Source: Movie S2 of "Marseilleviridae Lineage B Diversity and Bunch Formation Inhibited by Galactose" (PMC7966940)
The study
The authors isolate giant viruses of the family Marseilleviridae from Japanese water samples, infect Acanthamoeba castellanii with them, and test whether simple sugars in the medium (galactose, mannose or glucose) alter the behaviour of infected cells.

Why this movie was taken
It is part of a time-lapse used for automated kinetic image analysis (PKA3 algorithm). Amoebae were infected with hokutovirus (lineage B, MOI 1) in glucose-free medium with 500 mM galactose added. Phase-contrast, single panel. Red outlines mark particles detected by the software, which may be single cells or aggregates; blue lines are each particle's track over 12 min. Images were taken at 45 s intervals; one second of movie is stated to equal one hour. No clock or scale bar is printed. Broad dark areas and dark spots can come from uneven phase-contrast light in 96-well plates. Unsure: file order points to the galactose movie, but the companion glucose movie has the same layout and no label distinguishes them.

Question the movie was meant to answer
How do the size, movement and spacing of infected amoebae change over time with this sugar present?

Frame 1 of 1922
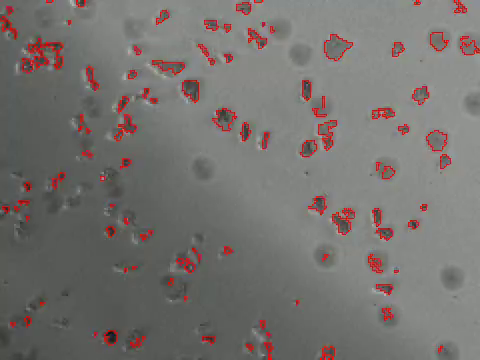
Acanthamoeba castellanii trophozoites normally crawl singly over the well floor, using actin to extend pseudopods and spiny acanthopodia and to engulf food. That appetite also exposes them to marseilleviruses, which are known from other work to enter by phagocytosis or endocytosis and replicate in a cytoplasmic factory before new virions are released. Infected amoebae typically round up and lose grip, and with some giant viruses they clump. At MOI 1, about a third of cells should escape the first round by chance, so the infection may spread in waves.

The experiment probably asks whether infected cells stick to one another through sugar recognition. If so, abundant free galactose could occupy the binding sites and keep cells apart. At 500 mM it is also a strong osmotic load, which could itself shrink or slow the amoebae.

For now the population is mostly dispersed. Many cells look irregular or elongated, as attached amoebae do, while others are compact; a few lie close together, though a still frame cannot show whether they adhere. No widespread clumping or clearing marks late infection. Motility cannot be judged yet without tracks, and the software splits or misses cells in the dim region, so outline size is not cell size.

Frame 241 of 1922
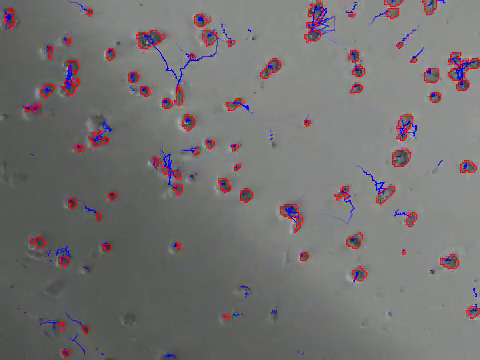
The amoebae first crawled vigorously, then most slowed and rounded up. Through the first two-thirds of the interval, cells left 12-minute tracks many cell lengths long, so their actin-driven crawling worked well in this medium. The longest, criss-crossing tracks may include identity swaps. Movement fell late in the interval. Now most tracks are short knots under compact, rounded outlines, although a few cells still travel.

This fits loss of pseudopods and grip as infection takes over the cell, perhaps with viral factories already forming, though none are resolved. The early motility argues against sugar paralysing the cells at once, but slower osmotic stress or starvation remains possible. If only about two-thirds were infected at MOI 1, so broad a slowdown could mean infection was more efficient or that such a general stress contributes.

Small groups formed and dispersed while cells were crawling. Some pairs and chains remain, but most cells are separate. This fits weak adhesion, but without a sugar-free control it does not show that galactose blocks it.

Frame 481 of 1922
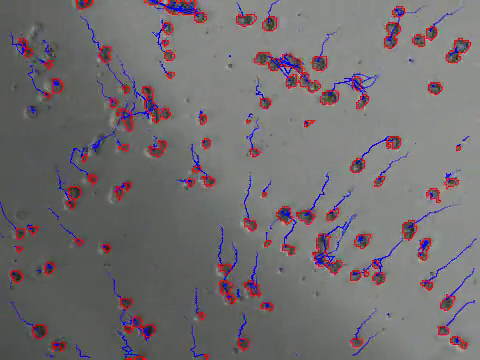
The amoebae seem to lose their hold on the well floor and drift. For the first half of the interval most stayed rounded and nearly still, consistent with the slowdown already noted. Directed movement then began in a few cells and spread across the field. Neighbours now leave long, nearly parallel tracks, with cells on either side heading obliquely inward and those between them moving straight along the same overall course.

Such shared paths among compact cells suggest weakly attached amoebae carried by slow flow in the well, probably after infection or osmotic stress weakened their acanthopodia and actin-based grip. Different headings argue against simple stage shift. A collective response remains a serious alternative: in earlier work hokutovirus-infected amoebae moved in one direction for about 10 h before bunching, unlike uninfected or kyotovirus-infected cells, and those authors proposed an unknown signal (PMC6988830). Few cells here look polarised, which favours drift. Track length therefore no longer measures crawling alone. A few amoebae barely move, so some grip probably persists.

Drift also brings cells together: more chains and clusters appear, some rearranging as they travel. Galactose does not prevent contact, but whether these contacts are adhesive depends on whether they last. No widespread lysis is visible.

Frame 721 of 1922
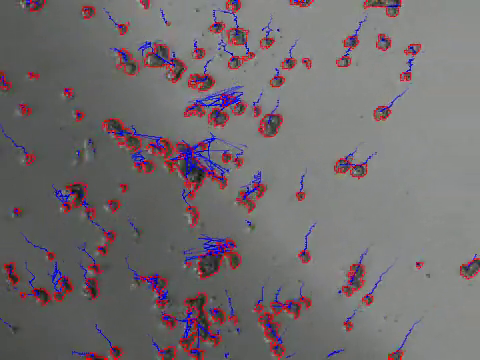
The amoebae are now gathering into multicellular clumps as more of them drift into view than leave; the area they cover rises by about three-quarters between 4 and 7.5 h. Clusters that were mostly loose chains give way to larger, thicker masses, most of them where the oblique streams converge. Outlying cells still move singly or in pairs. Convergence alone could crowd rounded cells, but the compact masses suggest that colliding cells also stick. Hokutovirus is known to induce such bunches, in which normal cells join infected ones (PMC6543897). Surface lectin-glycan contacts are a probable basis: tupanvirus raises a mannose-binding protein, and free mannose blocks its bunches (PMC6336878).

If this is the galactose movie, the sugar has not fully prevented clumping, but it may have limited it. In the companion glucose movie the largest clumps at this hour cover roughly four times the area, although that field started with fewer cells.

Drift replaces many cells in view, so I cannot follow one clump's growth. The zigzag tracks inside clumps are probably identity swaps, not vigorous crawling.

A few cells hold position for much of the interval while neighbours stream past. That supports passive drift limited by each cell's remaining grip. Widespread lysis is not evident.

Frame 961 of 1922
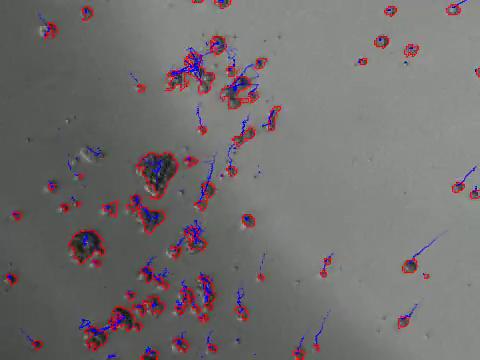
The amoebae are now holding together in clumps that outlast their collisions. One large mass enters with the stream and travels well into the field as a unit, changing shape and becoming more compact. A second, initially elongated group appears to round into a ball. Crowding by flow alone should not keep cells packed on the move, so cell-cell adhesion probably now exceeds their grip on the floor, perhaps through surface lectin-glycan bonds. The large mass advances about as far as neighbouring single cells, which supports passive transport rather than coordinated crawling.

Grip still varies: several single amoebae in the sparse region stay in place through most of the interval while others drift past. That region thins and large clumps stand farther apart, but I cannot separate recruitment into clumps from cells being carried out of view.

If galactose is present, it does not abolish lasting adhesion here; a partial effect would need a sugar-free control. Widespread lysis is still not visible.

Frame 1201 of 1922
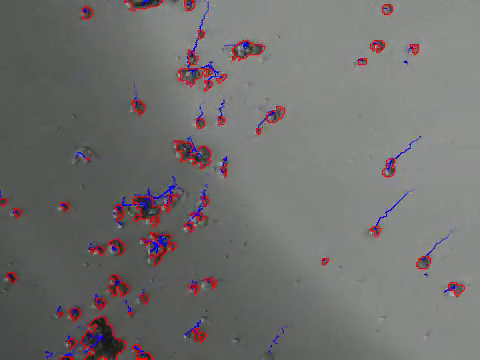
The amoebae now show two strengths of cohesion. The large mass stays packed as it drifts with the stream, then slows sharply near the field's downstream edge. Either it has found some grip on the floor or the flow is weaker there, since nearby single cells also leave short tracks. There it meets the rounded ball: the two touch briefly at their edges, separate again, and come back into contact late in the interval, so even compact masses join only weakly at first. Farther upstream, arriving groups join into a loose column that soon separates into smaller clusters. Contact alone therefore does not secure cells, and the earlier emphasis on lasting adhesion applies to the inside of compact masses but not to every meeting. Tight packing probably needs many bonds or time to form.

Floor grip remains just as uneven. Several cells upstream, and a small elongated group, hold position throughout, while one single cell stays put at first and then disappears from its place, probably having detached. Uninfected or later-infected amoebae might hold longer, but infection state is not visible.

The field is sparser, consistent with export downstream; widespread lysis is not apparent.

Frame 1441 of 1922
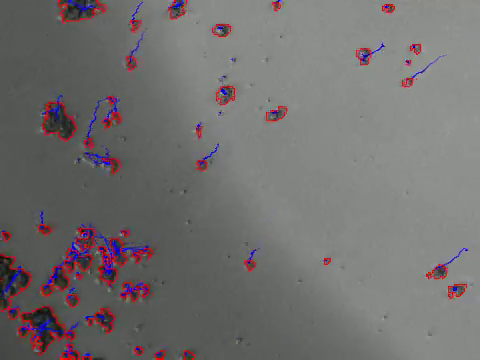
The amoebae are now packing into larger, denser clumps as the stream carries them to the downstream side of the field. A loose column of small groups appears to draw together into one compact mass that stays packed, supporting the idea that firm cohesion takes time. Other contacts stay weak: a chain of cells joins a passing mass, then separates and slows as a loose, branching group. That mass also passes over a spot where a single cell had held on, and the cell is gone afterward, probably picked up or dislodged.

Floor grip is changing in both directions, so the earlier picture of mainly losing hold needs revising. Two small groups arrive mid-field early and then stay put for most of the interval, perhaps re-anchored by surviving acanthopodia or sticky surfaces. Upstream, a long-stationary amoeba drifts away late and appears to meet a smaller neighbour.

Widespread lysis is still not visible. Lasting clumps remain compatible with partial inhibition by galactose.

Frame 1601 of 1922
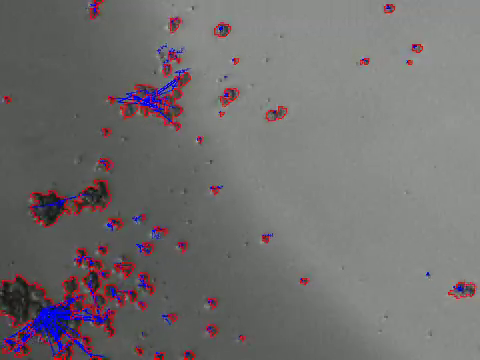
Cohesion now joins whole clumps as well as cells, though not equally firmly. At the downstream edge two dense masses, at first separated by single cells, come together into one broad dense body. Farther up, two compact masses drift downstream; the leading one slows, the follower catches up, and they stay linked by a narrow bridge. They do not yet round into one ball, so adhesion probably began where surface cells touched, with little mixing between the packed interiors.

Contact alone still fails often. Two drifting cells pass close beside anchored ones and move on. A loose column arriving from upstream gathers into an open, branching group. The small cells crowded beside the dense body first string together toward it, then open out again by the end. Dense packing and loose crowding thus sit side by side, so the earlier idea that firm packing mainly needs time is too simple; cells probably also differ in stickiness, perhaps with infection stage.

Late in the interval, tracks shorten across the field to small, often sideways knots. This near-simultaneous halt suggests the flow weakened rather than every amoeba regaining grip. Fan-shaped tracks over clumps are probably identity swaps. Widespread lysis remains absent.

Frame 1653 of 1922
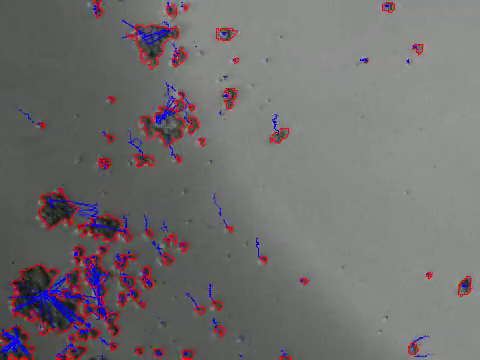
After the lull, the amoebae are carried off again on a new course, so the surrounding flow has probably turned rather than the cells choosing to migrate. Single cells first hold nearly still; then many, well apart, leave tracks heading down the field, roughly across their earlier course. A large mass entering from the upper edge moves before most singles, perhaps because it reaches higher into the flow and has less floor contact per cell. One amoeba on the open side, in place for nearly eight hours, slips off down the field as the flow turns, whereas others keep their place; grip may depend on the direction of pull as well as on the cell.

The turn tests cell-cell bonds. The two bridged masses swing around each other, and their outlines finally separate after about an hour of contact, so the bridge carried only a weak link. The open, branching group draws together as it moves but sheds a few cells. In the lower crowd, the dense body comes further into view with two lobes under one outline, although overlap could look the same as adhesion. Compact masses thus hold better than their narrow junctions. Widespread lysis is still not evident.

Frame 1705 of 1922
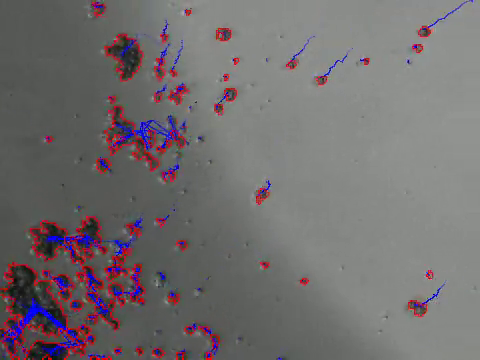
The amoebae keep rearranging their contacts as the flow turns again, now carrying freely drifting cells obliquely toward the crowded side. The two separated masses are slowed near the crowd, where they touch again and gain smaller cells between and beneath them, so their earlier separation was not final. They still form distinct lobes, consistent with bonds at their surfaces and little mixing inside.

Higher up, a drifting compact mass meets the open group and spreads into a branching chain. This weakens my claim that compact masses reliably hold together: their bonds probably yield when one part is held and another is pulled. A second mass entering behind stays dense but lengthens.

Floor grip also changes both ways. One drifting amoeba settles and stays, while a long-held cell or small group near the far side lets go late. Several others remain anchored. The continuing clumping argues against complete galactose inhibition, and widespread lysis is still not evident.

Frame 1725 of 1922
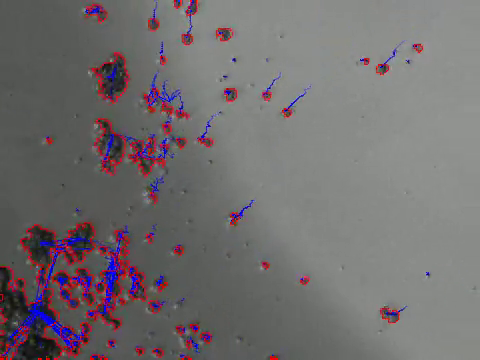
The amoebae are still sorting into firm and loose associations as the flow presses them toward the crowd. The branching chain's leading end draws back into a compact oval mass and pulls away from its looser trailing cells. The mass behind it, which had lengthened, becomes more compact. Tight packing therefore recovers after stretching, probably because densely bonded cells settle back together while poorly bonded ones are shed.

At the crowd, the two lobes pack more tightly but draw slightly apart. Small cells now string between the left lobe and the large mass below, and others line up in a nearly continuous column alongside. These networks could reflect adhesion or simply crowding where drift slows; the long straight tracks between clumps are probably identity swaps.

Contact remains selective: one drifting cell brushes an anchored neighbour and passes on, while another leaves its anchored partner and meets a small cell farther downstream. Several anchored amoebae do not move. Widespread lysis is still not evident.

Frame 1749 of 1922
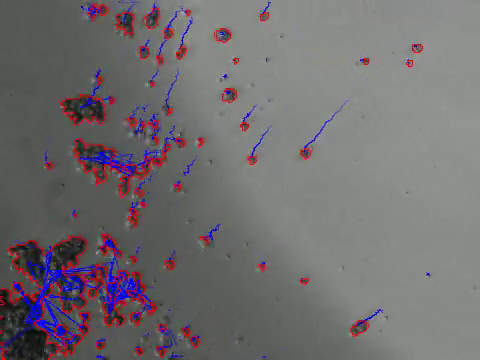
The amoebae are re-forming contacts as clumps slow toward the crowd, so the earlier idea that firm masses shed poorly bonded cells was premature. The oval mass that had pulled away from its looser trailing cells meets them again early on and spreads sideways, with a string of cells now stretching from one end. The mass behind it also turns from tall to broad, perhaps tumbling or reshaping in uneven flow.

At the crowd, the two lobes meet at their lower ends and form a V, then gain contact with the small clusters beneath. Their outlines remain separate lobes, again suggesting surface bonds without mixing, although crowding could also hold them together. The long straight tracks there are probably identity swaps.

Single amoebae still differ in floor grip. One drifts steadily across the sparse region without sticking, while several others hold their place. A small group on the far side barely moves, then speeds up, probably losing anchorage. Widespread lysis is still not evident.

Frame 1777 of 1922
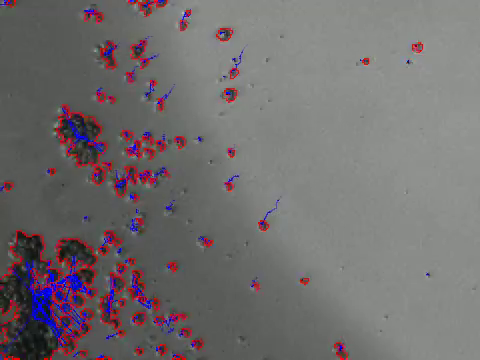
The amoebae are trading weak contacts for firmer ones as the drift slows. The dense head of the branching chain swings up to meet the mass following it, and by mid-interval the two pack into one body while the string of looser cells falls away as separate small groups. Selective shedding, which I had called premature, therefore regains support, probably because cells with many surface bonds stay together when flow pulls on the group. How far the two masses mix inside is not resolved.

At the crowd, the V opens again: the left lobe lengthens into a column reaching the large mass below, while the right lobe rounds over smaller clusters. The nearby network of cells loosens into separate rows, so crowding alone does not bind every neighbour.

Tracks of drifting singles shorten across the field, suggesting weaker flow rather than recovered grip. One drifter passes an anchored amoeba without sticking; several anchored cells stay put. Widespread lysis is still not evident.

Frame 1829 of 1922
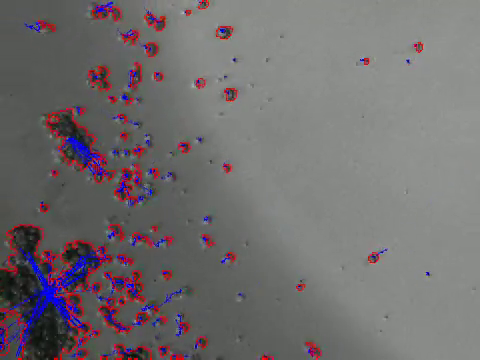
The amoebae show again that tight packing can be undone, as the flow shifts and then weakens. The upper body formed by two merging masses stays compact at first, then stretches into a slanting band whose lower end touches smaller cells. I treated that merger as firming of contacts, but the clump is better seen as a yielding material: bonds between cells probably break and re-form as uneven flow pulls on it. The loose groups below first bunch together, then open into a ring-like chain.

Near the crowd, freely floating cells turn from drifting inward to moving obliquely back toward the open side, while one on the far side keeps drifting inward and slows. Such opposing courses argue for circulating fluid rather than shared migration. The left lobe rounds into a head on a narrow neck, the right becomes a slanting arm, and a cleft appears in the large mass below.

Several anchored amoebae hold on throughout, whereas one leaves its neighbours and settles a short distance away. Widespread lysis is still not evident.

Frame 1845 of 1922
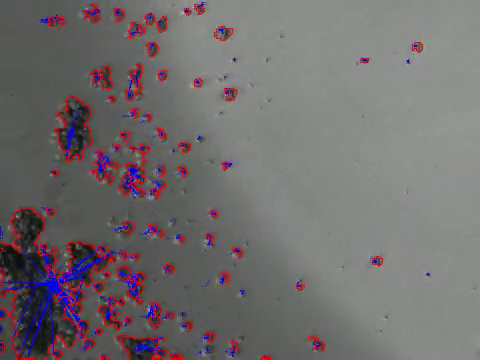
The amoeba clumps are again separating at thin junctions while their dense parts pull together. The slanting band swings upright and shortens into a compact, two-lobed body, and by mid-interval the smaller cells at its lower end are left behind as a separate group. This supports a yielding material that recoils once poorly bonded cells let go, although slackening or turning flow could also reshape it. The ring-like chain below closes into a denser cluster, probably as new contacts form.

At the crowd, the rounded head moves away from the large mass, but its narrowing neck holds. A few contacts can therefore carry load for a while. Another dense mass comes further into view at the lower edge.

Most free cells drift slowly toward the open side. One near the crowd shoots ahead and then nearly stops, perhaps reaching the floor or slower fluid. Several anchored singles stay put. Widespread lysis is still not evident.

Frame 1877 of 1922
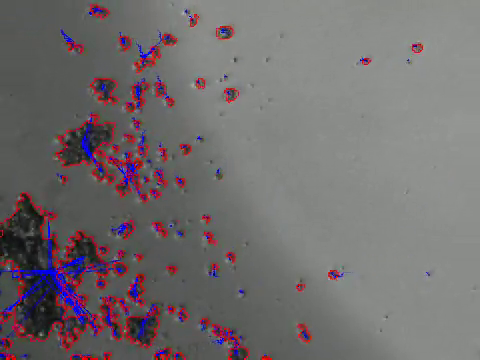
The amoebae are thickening some of their weak junctions as opposing drift pushes groups together. Near the crowd, the narrow neck below the rounded head broadens until head and large mass form a continuous, pointed body. My last note had the neck narrowing under load; this reversal suggests the few surviving bonds held the parts close enough for more to form, though slackening tension or a change in viewing angle could look similar.

Free cells in the upper crowd move down while the dense mass at the lower edge moves up and packs into a compact block, again fitting circulating fluid. The two-lobed body above tilts and spreads into an irregular mass that approaches or touches the looser group below, so its compact shape was again temporary. Small cells also string together near the lower edge.

On the open side, one amoeba drifts steadily inward while several neighbours hold their place, so floor grip remains uneven. Widespread lysis is still not evident.

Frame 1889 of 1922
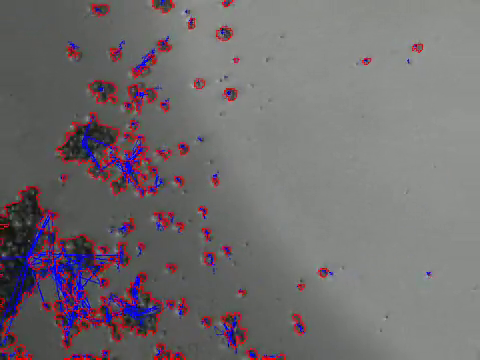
The large mass now sheds its weakly held border cells while its thickened neck holds. Its lower lobe shifts outward toward the edge of view, mostly late in the interval, opening a gap beside a ragged string of small cells that stays behind. Head and lobe still look continuous, which supports the idea that the junction gained bonds. Part of the mass is now out of view, however, so rotation or tumbling could exaggerate the loss. The dense fans of tracks there are probably identity swaps.

Elsewhere contacts increase: the compact block near the lower edge joins the small column above it, the nearby string of cells bunches into a cluster, and the upper mass tightens against the looser group it had approached.

Free cells above the middle of the crowd mostly drift down while those below drift up, both edging inward, as converging flow would produce. On the open side one amoeba drifts slowly inward past neighbours that hold their place. Widespread lysis is still not evident.

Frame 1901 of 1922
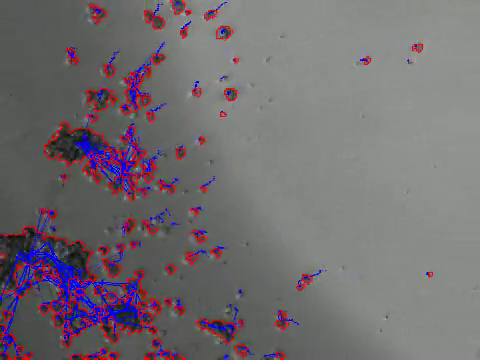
The amoebae are knitting the large mass to its dense neighbour even as the mass itself changes shape. Its pointed head sinks steadily toward the edge of view, and by the end its flank reaches the clump beside it through a broad, arched band of cells. The border cells I described as shed are partly drawn back in, although two near the former head stay behind. New surface bonds would explain the joining, but tumbling or overlap could look similar, and much of the mass is out of view.

The upper mass lengthens and tilts while the open ring of cells below it closes into a denser group, so rearrangement continues without tight packing everywhere.

Free cells now travel farther, most heading inward, including lower ones that had been rising, so the flow has turned and strengthened. One drifter reaches an anchored amoeba on the open side; whether they stick is unclear. Another long-held cell begins to slip late, while several others stay put. Widespread lysis is still not evident.

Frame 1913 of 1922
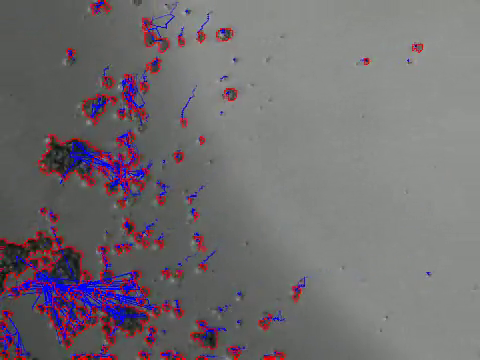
The large mass is loosening internally, so the clump still behaves as a yielding material. Its broad, arched band holds early on, then late in the interval opens into a string of small cells between two dense bodies, leaving my claim of new bonding there less secure. Bonds probably part where few cells share them, though thinning overlap would look similar.

Elsewhere cohesion tightens. The upper mass shortens and rounds while keeping its looser companions, and sinks over a single cell below it, which it either captures or hides. A triangular group near the lower edge also packs into a compact ball with a short tail. Near the upper edge, a descending cell comes to rest against a drifting pair.

Flow now carries many upper free cells down, while a clump beside them edges up, again indicating circulating fluid. One amoeba travels far past neighbours that barely move. Two touching amoebae on the open side slip downward together, suggesting they stick. Widespread lysis is still not evident.

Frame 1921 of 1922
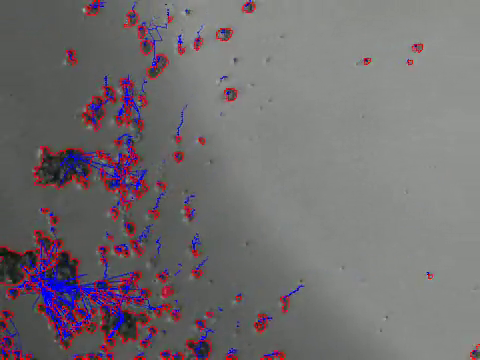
The amoebae end the recording still breaking and remaking contacts, with dense cores outlasting the thin links between them. The upper mass stays packed and sinks slightly, but a gap widens between it and its looser companions, leaving only a narrow string of cells, so my last note's view that it was keeping them now looks less secure. In the large mass, small cells still straggle between the two dense bodies as these settle, consistent with few bonds there. Higher up, one cell leaves its partner and descends against the cell below, again showing a weak bond given up for a new contact.

Mostly downward flow still moves free cells, while several singles stay anchored; one round cell on the open side has now held its place for more than 13 h. On the same side, the touching pair slips farther without parting, supporting adhesion.

After about 24 h, widespread lysis is still not evident. If this is the galactose movie, the sugar has not abolished clumping. The companion glucose movie built much larger clumps in its first 9 h, which fits a delay or reduction by galactose, but one field each and no sugar-free control leave that open.

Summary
Acanthamoeba normally crawls by actin-driven protrusion while gripping the floor. Infected cells often round up, and hokutovirus is known to make them gather in bunches (PMC6543897), but infection state is not visible here. The amoebae start mostly dispersed and irregular. They crawl vigorously for about two hours, then most slow and round up by 3 h. From roughly 4.5 to 6 h, many move on shared courses while small floor marks and anchored cells stay put, so fluid flow probably carries cells that have lost grip. Cells stream into view until about 8 h. Clusters appear by 6 h, thicken by 9 h and travel as units by 12 h, which shows cohesion beyond crowding, perhaps through surface lectins binding glycans. From 15 to 20 h, open areas thin as masses gather on one side and dense ones merge there. Flow stalls near 20 h, then resumes with changing direction. Until 24 h, clumps stretch, split and rejoin, with dense parts usually outlasting thin links. Widespread lysis is never evident.

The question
Partly answered. Movement changes from crawling (before frame 241) to near stillness (241), then shared-course movement that is probably passive drift (481 onward), so later track length does not measure motility. Cells become compact, while detected particles grow into multicellular masses (721, 961, 1201, 1845, 1921). Spacing changes from scattered cells to a sparse region beside a crowd, although export from view contributes. Early outlines split or miss cells, and late fan-shaped tracks are probably identity swaps, which limits measurement. If this is the galactose movie, the sugar does not abolish clumping but may delay or reduce it: in the companion glucose movie cells slow equally by 3 h, yet the largest clumps at 9 h cover roughly four times the area seen here. That is one field each, with different starting cell numbers and neither free of sugar. Proof needs sugar-free, uninfected and osmotic controls with replicates.

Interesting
1. Most cells round by 3 h here and in the companion, so early rounding is not special to galactose. Infection or the shared sugar load could explain it; glucose is a component of some encystment media (PMC11873398). Intact cells at 24 h are not surprising, since in growth medium hokutovirus bunches were present at 24 h and dissolved into small rounded cells by 36 h (PMC6988830). The observation is fairly firm, the cause uncertain. Test with calcofluor white for cyst walls, viral DNA and an uninfected 500 mM control.

2. A few amoebae hold position while neighbours drift. One round cell stays put from frame 841 to 1921, over 13 h, while its outlined area falls by about a third. It may be uninfected, infected later or beginning to encyst. Anchorage is clear, its cause a guess. Test by staining viral factories and cyst walls in anchored and drifting cells after a gentle wash.

3. The shared course starts before the clumps thicken. Earlier hokutovirus movies showed a directional bias missing from uninfected and kyotovirus wells, read as a collective response (PMC6988830). Flow acting on cells that let go explains the present movie more simply, and later clumps yield to it, stretching, parting at narrow links and re-forming (1725 to 1921). I am moderately confident, because overlap and tumbling can mimic yielding. Test with tracer beads in infected and uninfected wells, three-dimensional imaging, and added mannose.

